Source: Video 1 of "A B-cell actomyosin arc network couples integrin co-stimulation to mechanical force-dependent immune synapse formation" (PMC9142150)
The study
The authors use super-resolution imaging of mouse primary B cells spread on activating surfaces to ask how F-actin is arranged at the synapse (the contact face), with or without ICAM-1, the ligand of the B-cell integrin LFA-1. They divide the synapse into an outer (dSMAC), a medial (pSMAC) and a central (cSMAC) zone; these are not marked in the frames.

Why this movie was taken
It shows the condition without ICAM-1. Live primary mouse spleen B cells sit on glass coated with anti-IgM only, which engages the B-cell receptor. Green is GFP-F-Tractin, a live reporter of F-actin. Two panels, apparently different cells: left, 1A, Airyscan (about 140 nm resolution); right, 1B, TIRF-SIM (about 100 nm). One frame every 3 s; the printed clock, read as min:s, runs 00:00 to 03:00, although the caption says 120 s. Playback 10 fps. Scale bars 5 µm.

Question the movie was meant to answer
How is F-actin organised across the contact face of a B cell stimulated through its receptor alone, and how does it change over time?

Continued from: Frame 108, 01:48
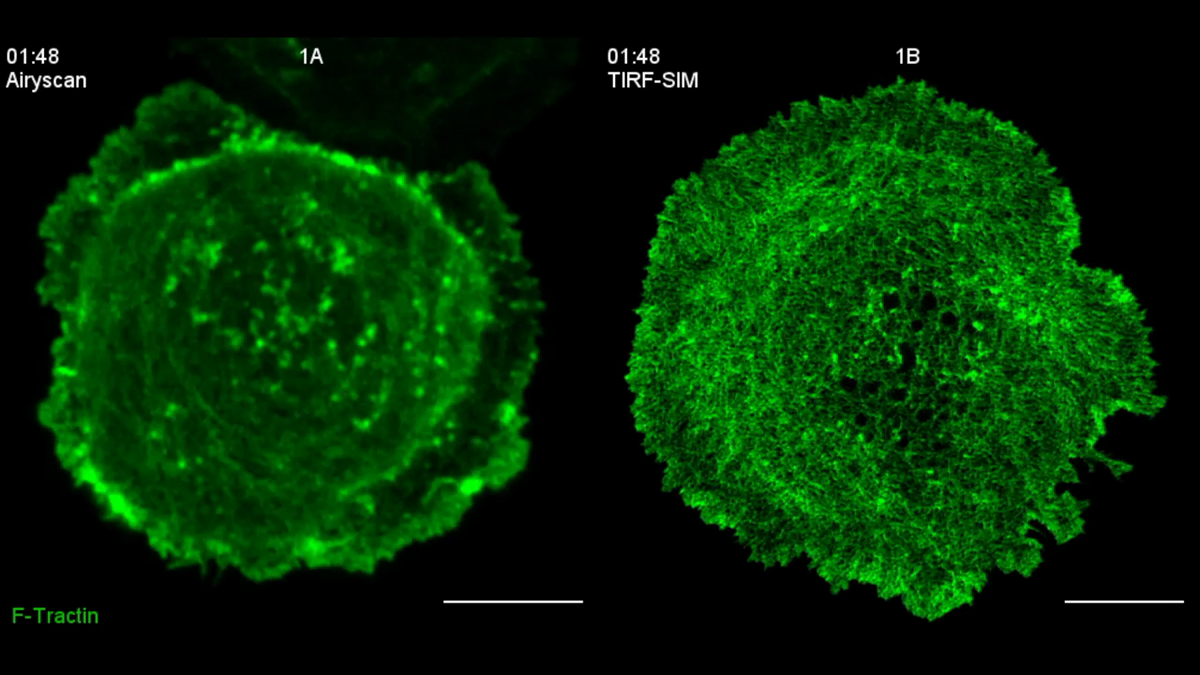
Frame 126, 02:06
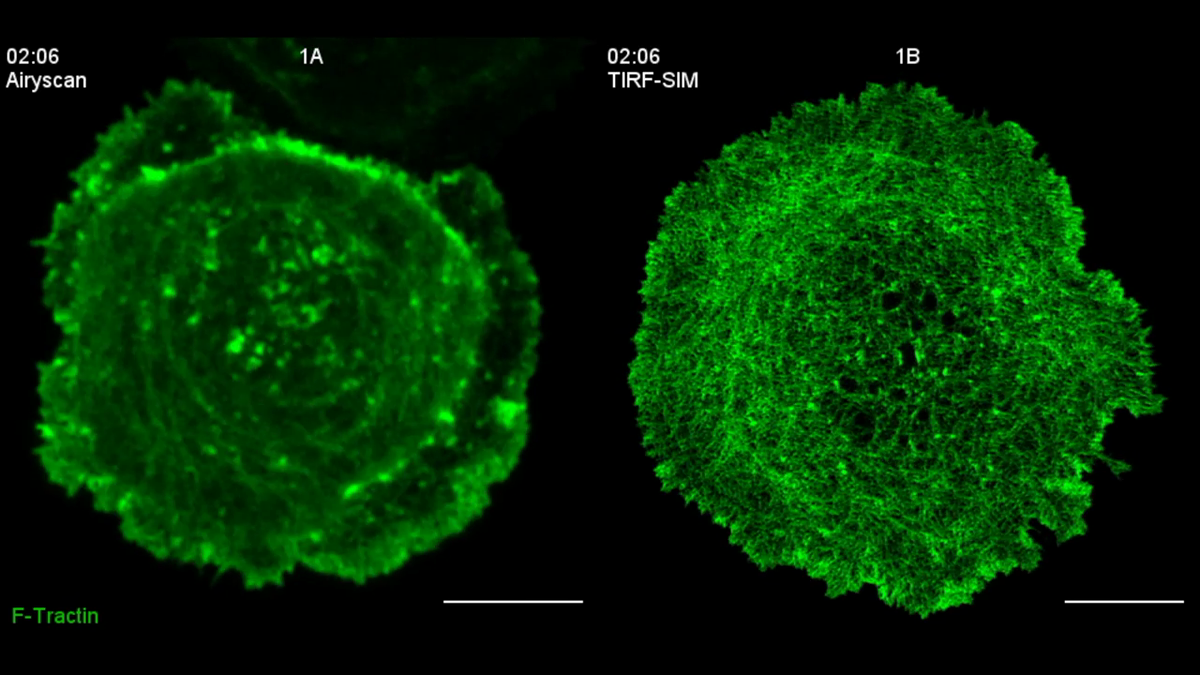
The Airyscan cell finishes dismantling its most compacted edge while building new fringe beyond it, completing another stall-and-regrow cycle. The dense strip along the lower flank thins by about 01:54 and is gone by 02:06, replaced by a broader, serrated F-actin fringe reaching slightly farther out, probably through disassembly and renewed Arp2/3 branching. The opposite lower flank spreads into a smooth lobe, leaving a dense streak inside it that may be old rim or inset band. A side notch with short spikes forms, so the cell still does not protrude uniformly.

Curved bundles are clearer around much of the interior. A bright cluster emerges among the central foci from about 02:00, while the foci as a population stay about as widely spread as before, which points to local assembly rather than inward gathering.

The TIRF-SIM cell keeps its main gaps, but one central region thins into a sparse patch crossed by fine strands. F-actin thickens beside the retraction-fibre-like strands from about 01:57. Its outer meshwork keeps flowing inward at about 1 µm/min.

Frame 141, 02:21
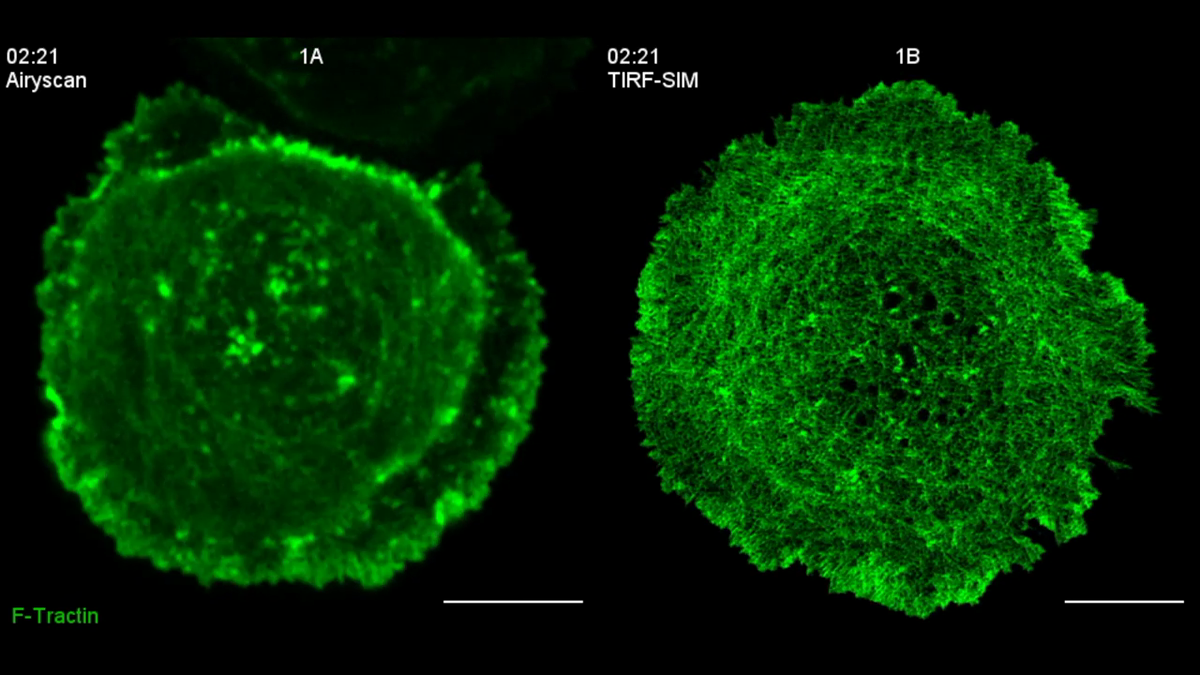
The Airyscan cell evens out its lower margin while compacting the edge beside it, so protrusion and stalling still trade places locally. The side notch fills by about 02:15, and by 02:18 the lower notch also closes, leaving a nearly continuous, serrated F-actin fringe, consistent with renewed Arp2/3 branching. Just below the former side notch, the bulging lobe flattens inward, and F-actin condenses into a thin, dense rim from about 02:15, probably as extension slackens and the edge contracts or folds. Both upper lobes also narrow, gaining dense spots at their bases.

Inside, one curved bundle on this flank sharpens until 02:12 and then fades without clear inward travel, so individual arc-like bundles are short-lived here. The bright central cluster opens into a rosette of smaller dots, and a separate focus brightens nearly in place, again favouring local turnover.

The TIRF-SIM cell partly refills its sparse central patch while the main gaps persist. Its upper flank beside the side lobe bulges out by a few tenths of a micrometre with a denser, jagged rim, against continued inward flow in the meshwork behind it.

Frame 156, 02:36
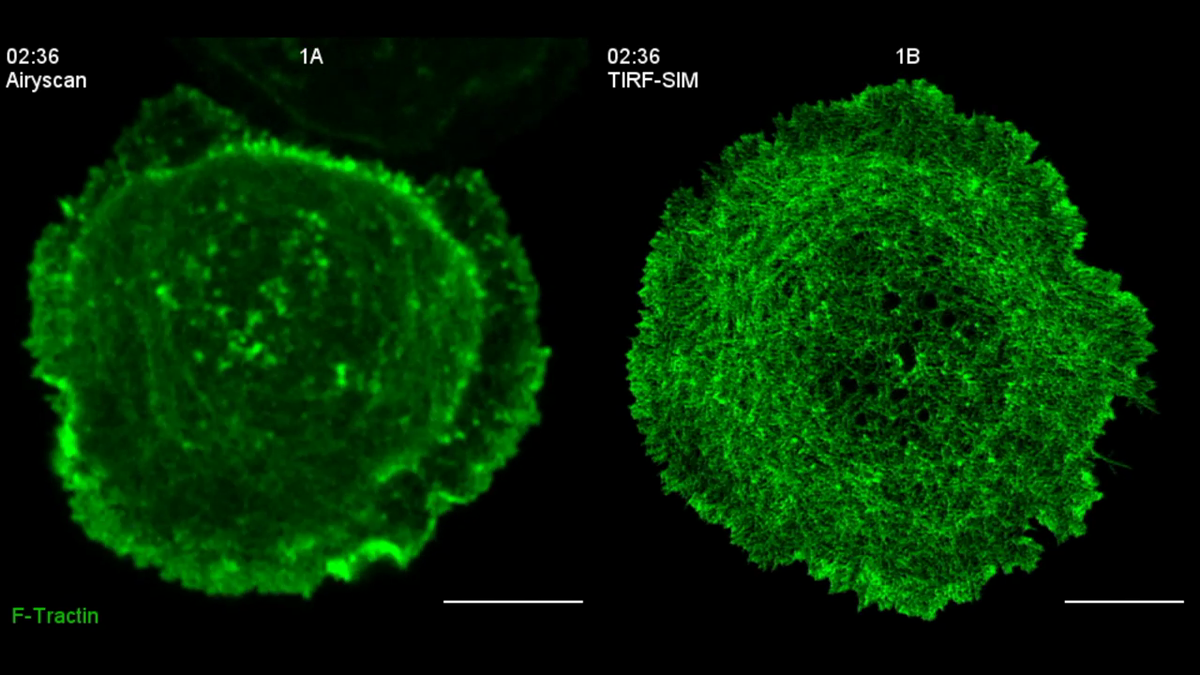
The Airyscan cell loses the even lower fringe it had just built, so smooth protrusion under receptor signalling alone is short-lived here. From about 02:27 a notch reopens and the edge on either side draws inward by up to roughly 1 µm. By 02:30-02:36 F-actin condenses there into a thick, concave rim, probably as Arp2/3-driven extension slackens and the margin contracts or folds up. On the opposite flank, one lobe advances by about 0.4 µm while the margin just below it withdraws slightly and its dense rim lengthens.

Long bundles inside that flank sharpen by 02:33 into nearby strands that converge toward one end, but they stay nearly in place, again showing no clear inward travel. The central rosette loosens into short, irregular strands, and the separate focus resolves into a close pair, consistent with local turnover.

The TIRF-SIM cell pulls in its dense, jagged upper flank by roughly half a micrometre, suggesting its edge also stalls locally. Curved, edge-parallel texture becomes clearer in its outer meshwork, while the main central gaps persist.

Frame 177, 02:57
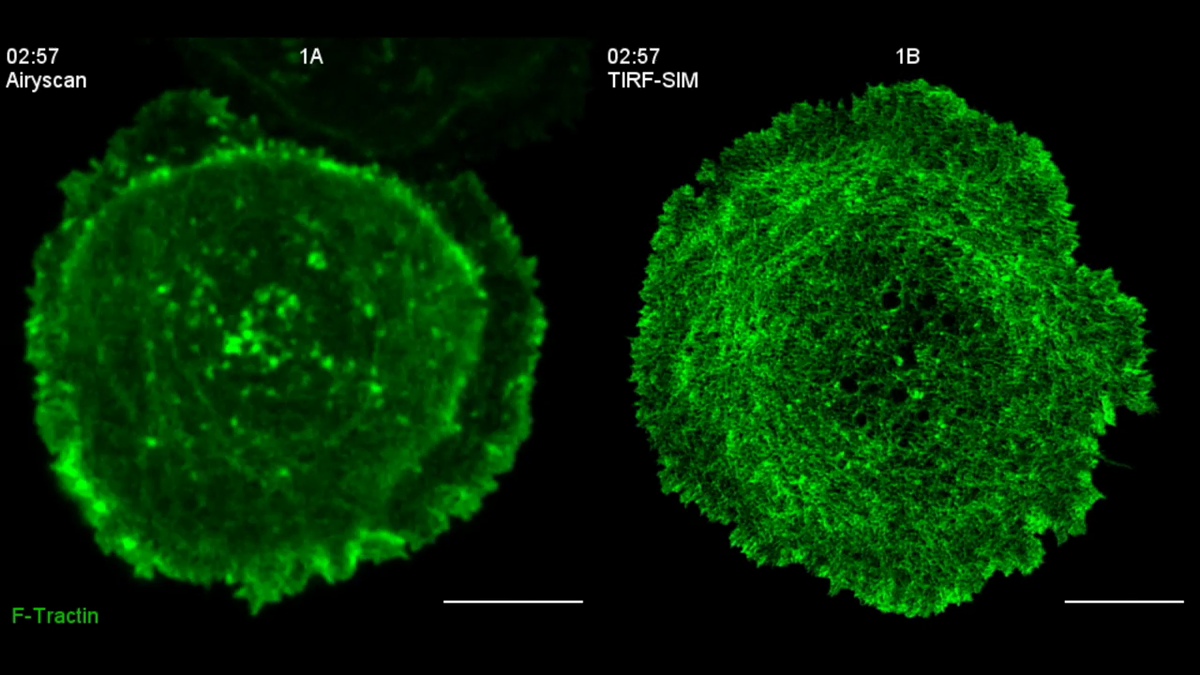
The Airyscan cell reopens its compacted lower edge as it compacts the neighbouring flank, so protrusion keeps changing place. The thick concave rim thins from about 02:39 and breaks into a serrated fringe that fills the adjoining notches by 02:48-02:57, probably through F-actin disassembly and fresh Arp2/3 branching, or a fold flattening. On the opposite flank, the notch fills while dense F-actin shifts to the margin just below it, stretching into a band by 02:57. This may be a new stall beside the old one rather than the same actin sliding along the edge.

Inside, concentric strands appear below the central foci from about 02:42, a further sign of arcs. The actin between centre and fringe creeps inward at about 0.2-0.3 µm/min, several times slower than in the fringe. The close pair disperses by about 02:45, while the central foci condense into a brighter cluster, by coalescence or local assembly.

The TIRF-SIM cell now shows a clearer ring of edge-parallel F-actin. The contrast comes mainly from a thinning centre; the ring itself is no denser than before. Outer meshwork still flows in at about 1 µm/min and stops before the fixed central gaps, so the centre loses F-actin gradually while remaining meshed.

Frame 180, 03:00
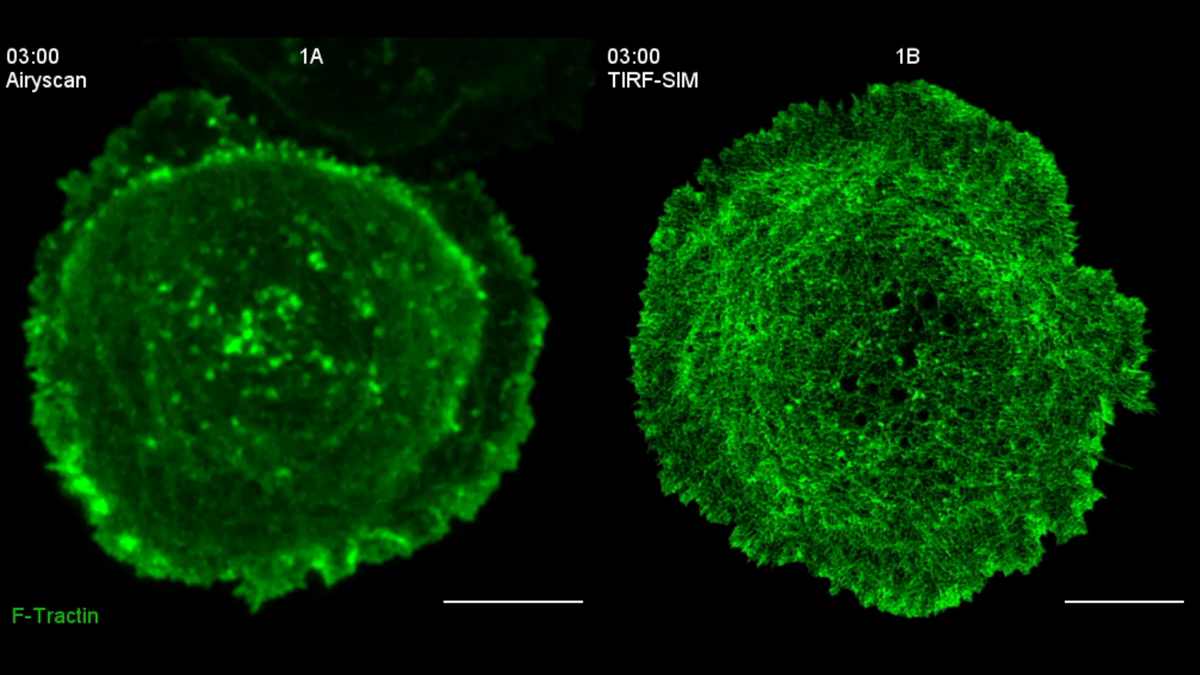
Both B cells hold their layout over this last 3 s step, so the actin changes are small and local. In the Airyscan cell, the dense F-actin band on the lower flank looks clumpier, which may be early loosening but is too brief to count as another reopening. One interior focus brightens in place, while the central cluster stays put.

The TIRF-SIM cell keeps its main actin-poor gaps in position. One beside the upper pair becomes rounder, and a neighbouring F-actin focus becomes more fragmented, consistent with fast local turnover inside a persistent network.

Across the movie, B cells on anti-IgM without ICAM-1 keep a dynamic, probably Arp2/3-branched margin that feeds retrograde flow: in the TIRF-SIM cell about 1 µm/min near the edge, 0.5 µm/min midway and none in the centre, where meshwork persists. Edge-parallel bundles appear between edge and centre. They are faint, and some move inward while those beside the Airyscan cell's advancing flank stay still, so calling them contractile arcs remains a guess that needs myosin II imaging.

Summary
Both B cells were already spread on anti-IgM at 00:00, so the movie shows maintenance and remodelling of the contact rather than first spreading. The margin, probably built by Arp2/3-branched actin, stays restless and feeds retrograde flow. In the TIRF-SIM cell, meshwork moves inward all round, at about 1 µm/min near the edge, 0.5 µm/min midway and 0.2 µm/min nearer the centre, where it stops. The cell's area hardly changes, so edge assembly must balance this flow. Its lower notches fill, a dense edge-parallel band moves inward from the lower flank (about 00:57-01:36), and the centre thins by about a fifth by 03:00, leaving a clearer ring around a still meshed centre. In the Airyscan cell, neighbouring edge regions alternate between a diffuse, serrated fringe and a dense, stalled rim over tens of seconds: regrowth by 00:27-00:39, lower-margin compaction at 01:36, reopening by 01:48, an even fringe at 02:21, and renewed compaction by 02:36. Its area grows by about 9%. Two flanks end 1-1.5 µm farther out while the opposite side withdraws by up to about 1 µm and the inset band shifts the same way, so the cell also creeps sideways. Central foci break up and regroup.

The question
The movie answers this largely. Without ICAM-1, F-actin forms a lamellipodium-like outer zone, roughly the dSMAC, with fast retrograde flow, then a slower medial meshwork, then a nearly stationary but still meshed centre (TIRF-SIM, 00:00 and 03:00). Edge-parallel, arc-like bundles appear between edge and centre but are faint and patchy (Airyscan, 01:36 and 02:36; TIRF-SIM, 02:21-03:00). Compared with the study's cells on anti-IgM plus ICAM-1 glass (Videos 2 and 3), medial flow is similar, about 0.4-0.5 µm/min under TIRF-SIM, but edge-parallel alignment is weaker; this compares single cells. It fits work in A20 B cells, where arcs at the inner face of the actin ring were seen with ICAM-1 but not on anti-IgG alone (PMC10705906). In the Airyscan cell, inner actin creeps inward at about 0.2 µm/min on average, faster on the trailing side and near zero beside the advancing flank, so some of this is the cell shifting. Myosin II, Arp2/3 and formins are not labelled, and without a non-stimulating surface the movie cannot show which events need receptor signalling. One cell per method limits generality, and the 120 s versus 180 s discrepancy makes rates uncertain.

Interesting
1. The TIRF-SIM cell keeps about ten central actin-poor gaps fixed to within 0.1 µm for the whole movie while the outer meshwork flows inward. Organelles, receptor clusters or membrane lifted off the glass could hold them open. Their persistence is clear; the cause is a guess. Test with membrane, lysosome and IgM labels.

2. Stalled edges may be a source of edge-parallel bundles. On the TIRF-SIM cell's lower flank, the edge draws back, a dense band appears behind it and moves inward, and new lobes grow outside (00:57-01:36). The Airyscan cell stalls and regrows one flank twice, about 50 s apart. Swings in Rac-Arp2/3 activity or membrane tension could drive this. The sequence is visible; its cause and any true periodicity are not. Test with longer kymographs, Arp2/3 inhibition, a Rac sensor and myosin II.

3. The Airyscan cell's central F-actin foci briefly form rings and rosettes (00:39, 01:36, 02:21) without clearly gathering. In other B-cell synapses such foci are Arp2/3-generated, are surrounded by formin-made filaments, form even on non-stimulating surfaces and rarely coincide with clathrin-coated pits (PMC6917489), so these are probably Arp2/3 foci rather than mainly clathrin sites. Limited resolution and focus drift make the shapes less certain. Test with TIRF-SIM of F-actin alongside WASP, clathrin and antigen.

